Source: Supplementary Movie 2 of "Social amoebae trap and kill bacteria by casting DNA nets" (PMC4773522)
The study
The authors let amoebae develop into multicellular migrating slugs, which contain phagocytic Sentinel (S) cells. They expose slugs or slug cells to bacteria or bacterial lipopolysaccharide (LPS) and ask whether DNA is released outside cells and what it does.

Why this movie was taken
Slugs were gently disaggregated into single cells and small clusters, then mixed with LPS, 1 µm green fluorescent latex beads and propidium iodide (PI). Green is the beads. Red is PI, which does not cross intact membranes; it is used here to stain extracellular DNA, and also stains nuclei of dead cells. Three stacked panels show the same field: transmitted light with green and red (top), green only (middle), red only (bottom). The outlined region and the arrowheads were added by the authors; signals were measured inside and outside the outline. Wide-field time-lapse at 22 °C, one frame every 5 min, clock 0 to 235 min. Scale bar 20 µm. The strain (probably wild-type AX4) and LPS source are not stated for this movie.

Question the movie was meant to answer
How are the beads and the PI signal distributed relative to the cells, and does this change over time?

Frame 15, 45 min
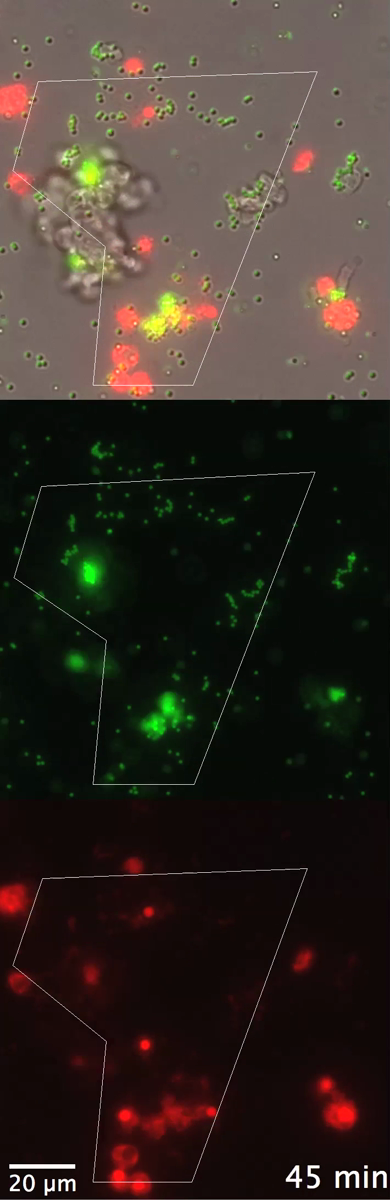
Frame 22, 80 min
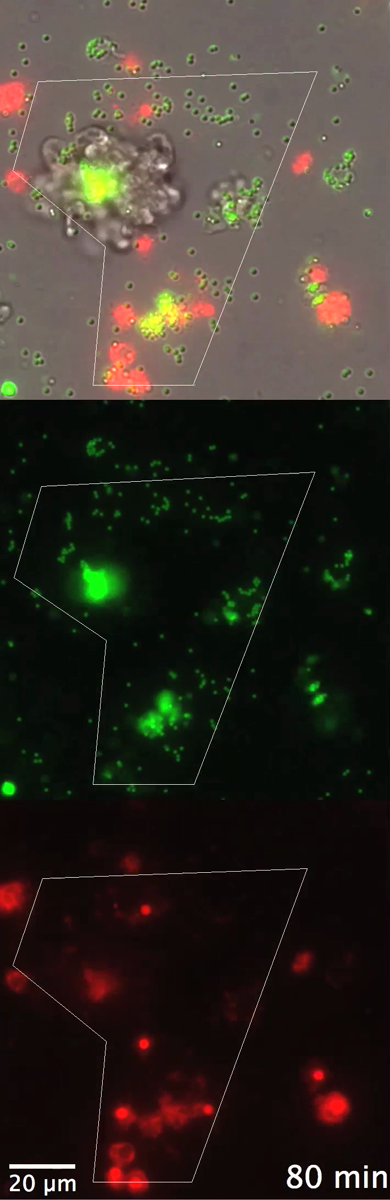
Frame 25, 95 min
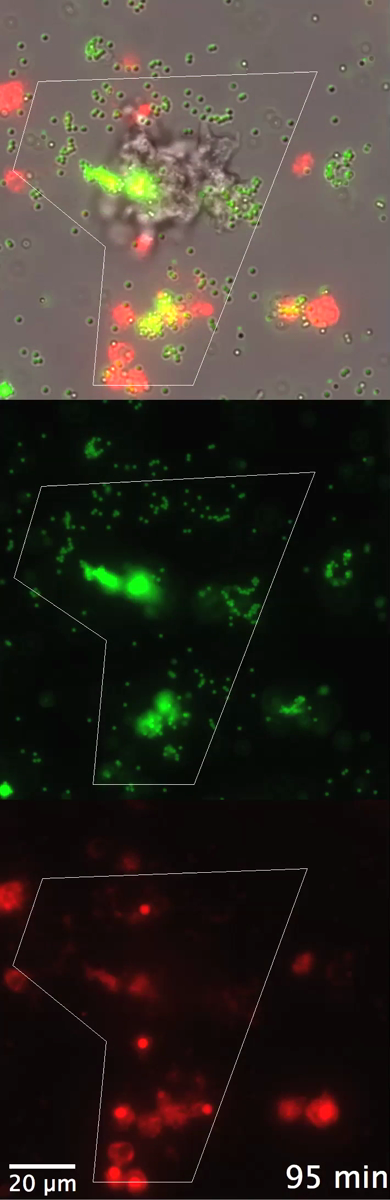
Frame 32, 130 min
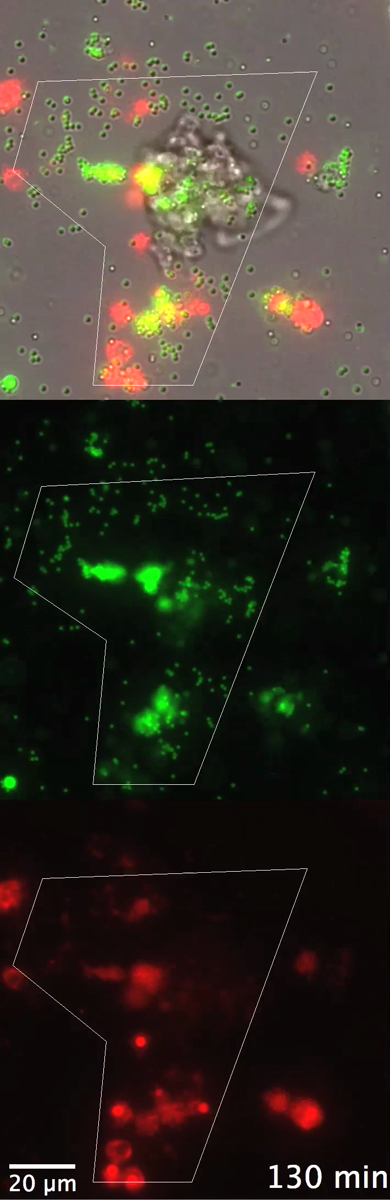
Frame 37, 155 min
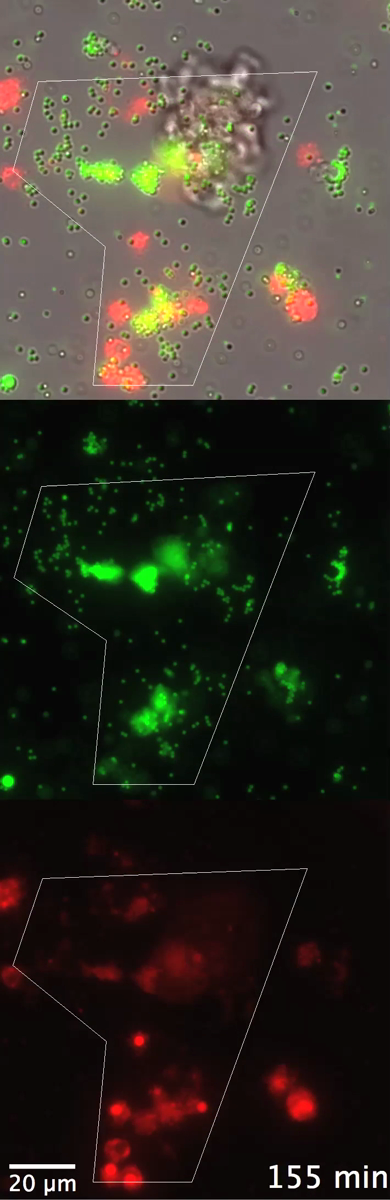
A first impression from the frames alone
Loose beads keep accumulating on ground the cells have left, as if footprints stay sticky. Seen: single beads build up for hours around the abandoned lower band and in patches matching earlier cell positions, while nearby ground stays sparse. Most of this happens with no living cells present, and the halo is wider than the visible PI band. Known: slug cells secrete slime and matrix. Inference: cells leave an adhesive deposit (DNA too thin for PI to show, slime or debris) that goes on catching settling particles. That would be a passive trap that outlasts the cells' presence. Focusing flow around obstacles is an alternative.

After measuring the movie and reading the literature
Ground left by amoebae keeps holding drifting beads
In one movie, drifting beads touched bare glass and glass that amoebae had left about equally often, but 97 of 161 stayed at least half an hour on the vacated glass against 14 of 158 on bare glass, and beads kept collecting at one abandoned site for about three hours.

Slug cells in this movie move over glass under a slow rain of 1 µm beads. The first reader noticed loose beads building up where cells had been. The tests that would name the cause (DNase, cellulase, no LPS, no cells) are not in the material I opened. What follows is one field.

After correcting drift, I outlined living clumps and followed each in-focus bead. The observation holds. The lower site, left by frame 15, goes from 2 to 24 beads in 675 µm²; never-occupied ground goes from 10 to 21 in 3050 µm². Stuck beads number 96 on vacated and 21 on never-occupied ground, a 7.5-fold rate difference (4.3-14.5), while all landings differ 1.3-fold (0.9-1.7). Counting only fresh sites gives 68 against 13, 7.7-fold. Of detected landings, 97 of 161 last 30 min on vacated ground and 14 of 158 elsewhere. Far from other beads (10 pixels) it is 24 of 51 against 3 of 108. So the difference is mostly in staying, not arriving, although landings are higher in hazy ground.

'Footprints stay sticky' needs narrowing. Starting sites gained 23 beads per 1000 µm²; ground overrun later gained 14 and 5, on few beads; distant bare glass gained 1.8. Existing beads also help, 3.5-fold within 8 pixels.

What the deposit is remains open. Red signal in the preceding frames predicts capture (model ratio 4.4, footprint 2.1). But beads and bright bodies add red themselves. With a red map fixed early, starting sites catch beads at similar rates with or without haze (13.9, 12.3, 21.0, 15.3), far above bare glass (0.8, 1.2), though the lowest bin is 3 beads. Surroundings of the brightest PI catch few. Early PI did not pick out future bead sites. I therefore withdraw a PI-only reading: DNA traps and a non-DNA coat are about equally likely.

Other movies cannot test bead capture. Movie 1 shows PI trails by eye, not clearly by area average; Movie 5 gained no beads anywhere.

The authors already state that floating beads gradually accumulate with DNA in migration tracks, show it in Fig. 2a, and plot green inside and outside the explored zone in Supplementary Fig. 1b. What is added is retention rather than arrival, about 190 min of capture after departure, and doubt that visible DNA alone explains it. I score it modestly.

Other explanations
1. Non-DNA coat (slime, membrane residue, matrix), a form of the same deposit. For: 10 beads at starting sites with early red excess under 6 in 7853 µm² frames against 5 in 58482 on never-occupied ground. Against: later-overrun ground without haze behaves like bare glass (1 bead). 40%, equal to the DNA version.
2. Beads sticking to earlier beads. For: model ratio 3.5 within 8 px and 0.26 beyond 16 px. Against: isolated arrivals still differ, 24 of 51 against 3 of 108 at 10 px, 4 of 18 against 1 of 90 at 16 px. A real amplifier; 10% as the main cause.
3. Flow focusing or uneven settling. Against: landings differ 1.3-fold overall. For: landings are higher in hazy ground, 28.8 against 10.0 on vacated and 25.3 against 12.4 on never-occupied, so delivery is not equal everywhere. 5%.
4. Beads dropped by departing cells. Explains aggregates (excluded), not a site free of cells from frame 15 that gains 22 beads. 2%.
5. Tracking, drift or pre-existing uneven glass. Fresh-site ratio 7.7 answers re-counting; glass patches that both hold cells and beads cannot be ruled out in one field. 3%.

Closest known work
PMC4773522 (opened; source): same field and same claim that tracks trap floating beads. Left as new: the effect is retention rather than landing, about 190 min of capture after departure, and stickiness at starting sites even where early PI is low.
PMC12887596 (opened in passages): Dictyostelium leaves retraction fibres and migrasomes on glass; no bead capture in the passages read.
PMC4937021 (opened in passages): authors' opinion; S cells trap bacteria and are shed; no match for bead, track, trail or slime.
PMC7943724, PMC4295883 (search openings only): DNA traps in general.

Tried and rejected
My first conclusion, that capture mostly needs faint PI haze and a footprint alone is not enough, did not survive the fixed early red map and is withdrawn. Subtracting red/blue before detection lost beads; replaced by green-only detection with the outline masked. Phase-correlation drift disagreed between runs; replaced by bead-displacement mode. Dwell time: stuck rate 8.0 at 1-2 frames to 17.4 at 16 or more, but later-overrun ground with longer dwell gained less, so no clean dose effect. Area-average PI in Movie 1 was inconclusive. Movie 5 as control: no free beads.

